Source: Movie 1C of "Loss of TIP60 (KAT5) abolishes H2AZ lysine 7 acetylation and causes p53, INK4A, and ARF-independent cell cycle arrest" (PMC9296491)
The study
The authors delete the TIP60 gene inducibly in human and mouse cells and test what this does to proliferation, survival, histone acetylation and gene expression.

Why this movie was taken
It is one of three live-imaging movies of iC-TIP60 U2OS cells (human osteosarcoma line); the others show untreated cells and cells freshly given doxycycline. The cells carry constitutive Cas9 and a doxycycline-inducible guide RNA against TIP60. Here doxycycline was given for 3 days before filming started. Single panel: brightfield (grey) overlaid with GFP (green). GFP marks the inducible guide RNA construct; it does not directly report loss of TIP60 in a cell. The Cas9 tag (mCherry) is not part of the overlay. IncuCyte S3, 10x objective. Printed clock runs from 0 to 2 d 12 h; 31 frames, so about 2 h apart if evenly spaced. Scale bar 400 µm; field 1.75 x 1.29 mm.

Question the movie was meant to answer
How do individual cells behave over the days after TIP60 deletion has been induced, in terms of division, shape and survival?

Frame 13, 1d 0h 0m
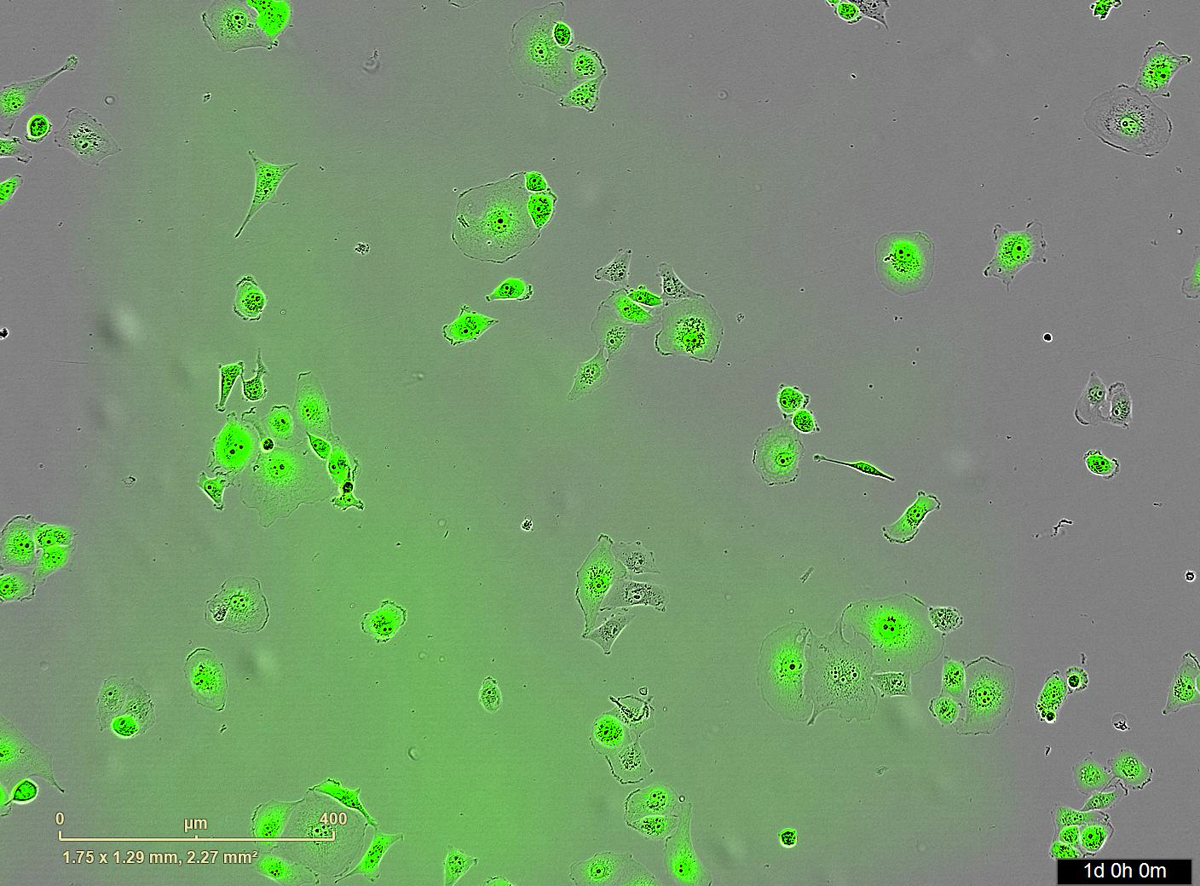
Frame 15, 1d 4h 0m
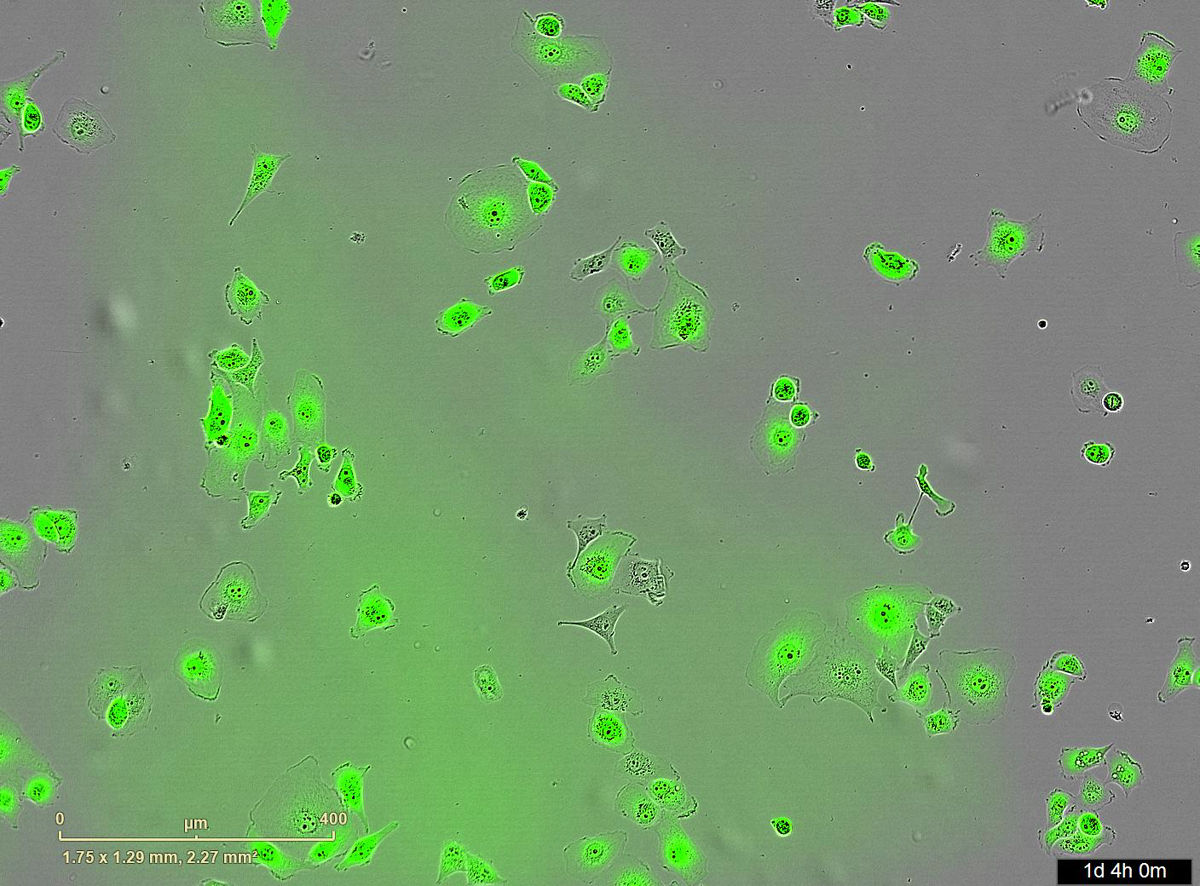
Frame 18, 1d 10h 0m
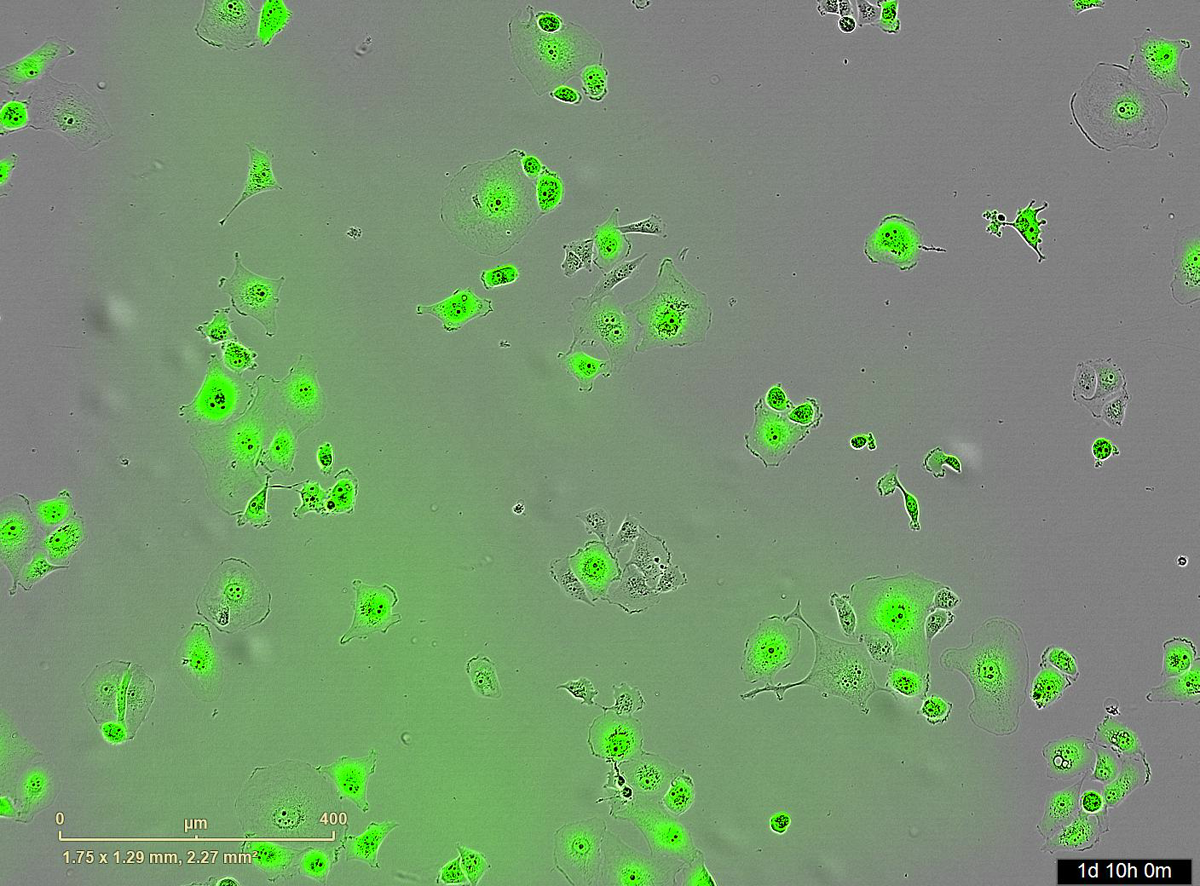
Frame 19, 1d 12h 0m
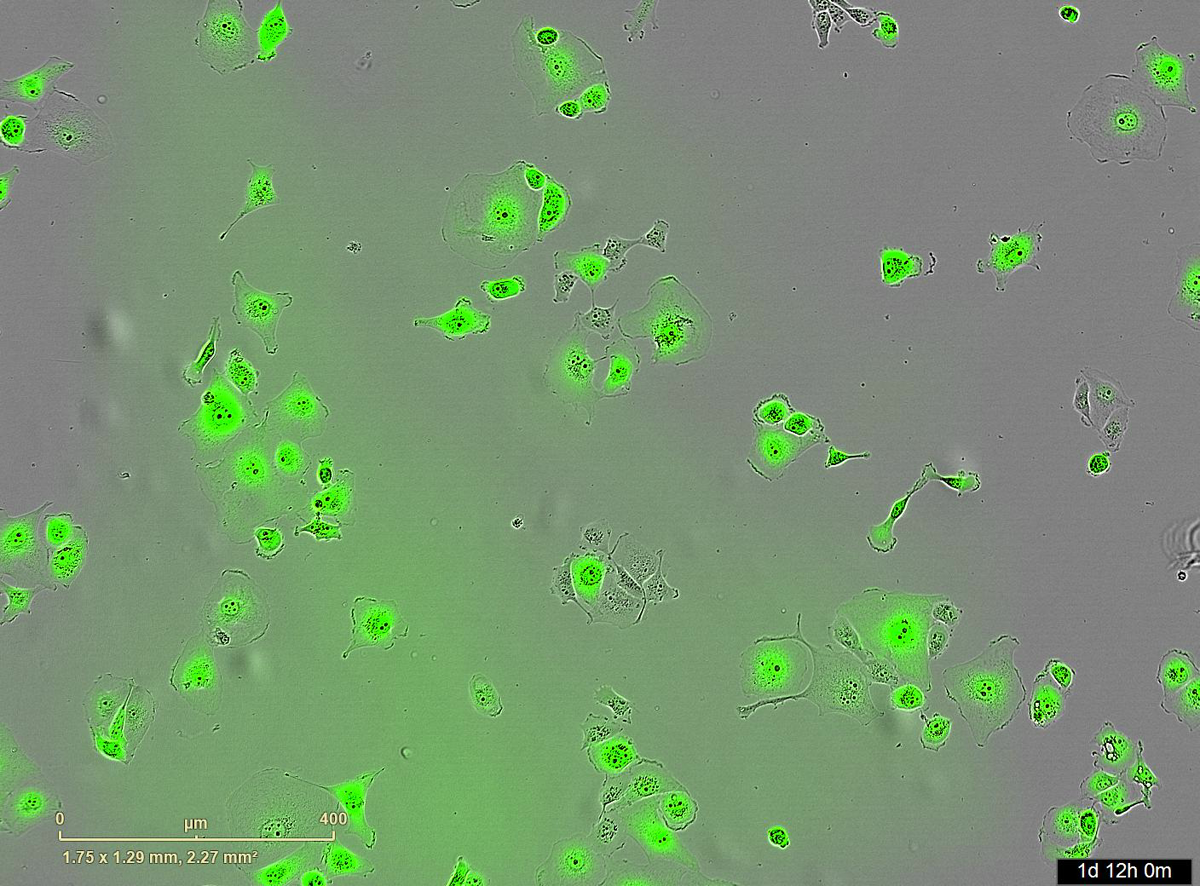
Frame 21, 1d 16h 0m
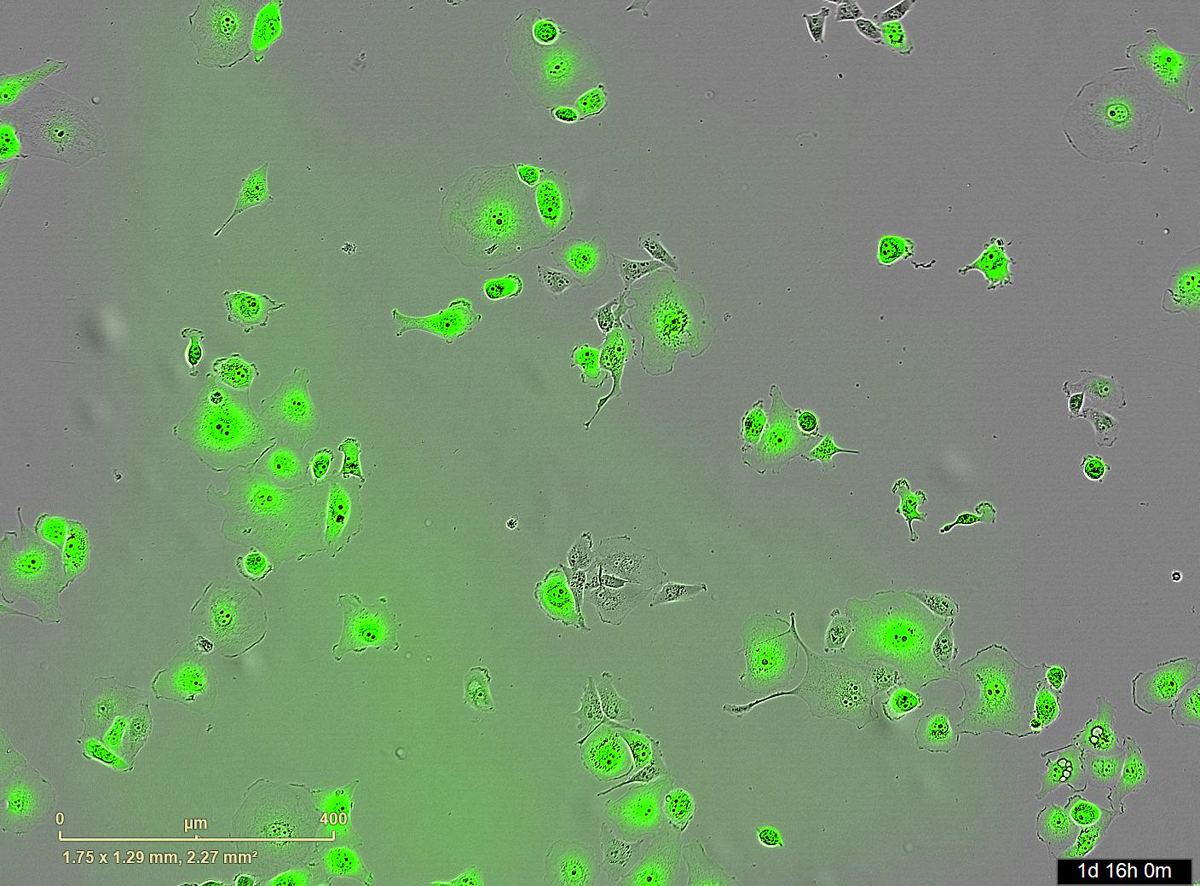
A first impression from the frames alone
Neighbouring tumour cells capture and carry dense, non-spreading bodies, perhaps hiding part of the death count. Seen: a small dense body that never spread sits alone for about 22 h. At frame 13 it is no longer free, and a dense body of similar size is on a GFP-bright cell that has reached the same spot. That cell seems to carry it for more than 30 h, and it ends as a small dark inclusion with a pale rim beside the nucleus. The brightest cell of the left cluster carries another dense body for about 30 h, until it can no longer be picked out, and a third is picked up at the far right near the end. The notes treated only isolated captures. Known: non-professional cells can engulf dead or living neighbours. Inference: repeated engulfment would make this population look less lethal than it is, and engulfed cargo could contribute to vacuoles, host enlargement or cytokinesis failure. Surface attachment without uptake remains possible.

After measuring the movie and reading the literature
Cancer cells pick up and carry dead-looking bodies
In a culture of bone-cancer cells given a drug to delete the TIP60 gene, five small, probably dead bodies were picked up and carried by neighbouring cells, two of them probably swallowed; cells filmed from the start of treatment carry such bodies too, so carrying is not specific to long-term gene loss.

What cannot be tested comes first: there is no depth, death or acidity signal here, so death of the bodies and their uptake are inferences.

Cells that are not phagocytes can tidy up dead neighbours. In this field, three days into TIP60 deletion, I found five pick-up or carriage events: the three reported, plus a body that fragments at frame 8 and is carried until about frame 21, and a collapsed corpse gathered by a lower-left cell. The isolated body stays free for 22 h, is reached at frame 13, clings to the brighter cell until frame 18, and then lies beside its nucleus to the end. Its bright optical halo, 187-206 in all 12 free frames, is at or below 122 in 8 of 11 measured frames from 19 to 30, though it returns at frames 22, 23 and 25. At far right a body goes from lamella to nucleus in about 4 h, its halo falling from 250 to 138, with only the last frame low.

I then ran the missing control. Three bodies carried by freshly treated cells kept their halo in 47 of 48 measured frames. The exception, 85 in one frame and back to 232 later, shows that apparent immersion can be transient. Thus uptake is probable in two of five events, not shown.

Other findings also cut the idea down. Two dense, non-spreading bodies spread later as living cells. Carrying for tens of hours occurs in freshly treated cells, one carrier rounds for division with the body outside it, and carriers go on dividing; whether swallowed cargo disturbs division is untested. The untreated movie offered few bodies, and my detector missed attached ones, so there are no rates. Two of five against none of three says nothing about TIP60.

The paper does not describe this. Its legend for this same field says no detaching or disintegrating cells were observed; at least one fragmenting body makes that too absolute. Its survival claim also rests on flow cytometry with few dead cells, and five events cannot overturn it, nor size a hidden death count.

Engulfment by arrested senescent tumour cells has been filmed at the same 2-h interval on the same kind of instrument, and homotypic uptake of dead cells is documented in 21 cell lines and rises in G2. What remains new is the setting and a caution about one legend sentence.

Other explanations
1. Surface attachment only, no uptake (about 25% focal, 30% far right, 55% brightest cell). For: 1B bodies stay on rims or tops for tens of hours, and one briefly loses its halo at f20 then regains it. Against: 8 of 11 low-halo frames in the focal body; steady inward path at far right.
2. The focal body was a living late-spreader taken in alive (entosis) (about 15%). For: 2 similar bodies later spread; teardrop shape at f14. Against: it never spread and ended smaller.
3. Inclusion arose in the host while the body floated away (about 5-8%). For: 2-h sampling and crossing cells at f19-20. Against: body visible attached in every frame f13-19.
4. TIP60 loss or the senescent-like state raises uptake (about 10%). For: 2 of 5 uptake-like in 1C against 0 of 3 in 1B. Against: numbers this small show nothing; one field each, different debris and density; carriage is equal in kind.
5. Engulfed cargo causes vacuoles, enlargement or cytokinesis failure (under 5%). Vacuolated cells near (1100,760), f13-25, show no capture beforehand.
6. Focus or display artefact (under 3%): bodies move with hosts over many frames.

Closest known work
Nearest, opened: PMC9632905, doxorubicin-senescent tumour cells engulf neighbours, imaged every 2 h on IncuCyte; also mentions efferocytosis of dying cells. Same: platform, arrested large tumour cells, cargo taken inward. Differs: MCF-7/MPE600, mainly living prey, chemotherapy, uptake proven with labels, digestion about 7 h.
PMC6695441, opened: 21 normal cell lines take up homotypic dead cells, up to 8.6%; says cancer cells do too. Differs: heat-killed prey, fixed and z-stack-proven.
PMC7864402, opened: attachment then engulfment, about threefold higher in G2 than G0/G1. Relevant since TIP60 loss raises G2/M. Differs: added necrotic cells, no TIP60.
PMC5505699, listing only: mitotic entosis. PMC10669708, listing only: vacuoles in senescent engulfing cells.
Left as new: only the setting (U2OS after TIP60 deletion) and the contrast with one legend sentence. Searches on TIP60 with engulfment and U2OS uptake found no direct match.

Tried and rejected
Automatic detection of dense bodies for rates: rejected, misses attached bodies seen by eye. Every dense round body counted as dead: rejected, 2 later spread. Halo loss in a single frame as proof of uptake: rejected by the 1B control, body C f20. Surface-only carriage for all cases: made unlikely, not excluded. Cargo linked to vacuoles or failed division: not seen. SiR-DNA specks beside one nucleus in 2B: micronuclei or ingested DNA cannot be told apart, not used.

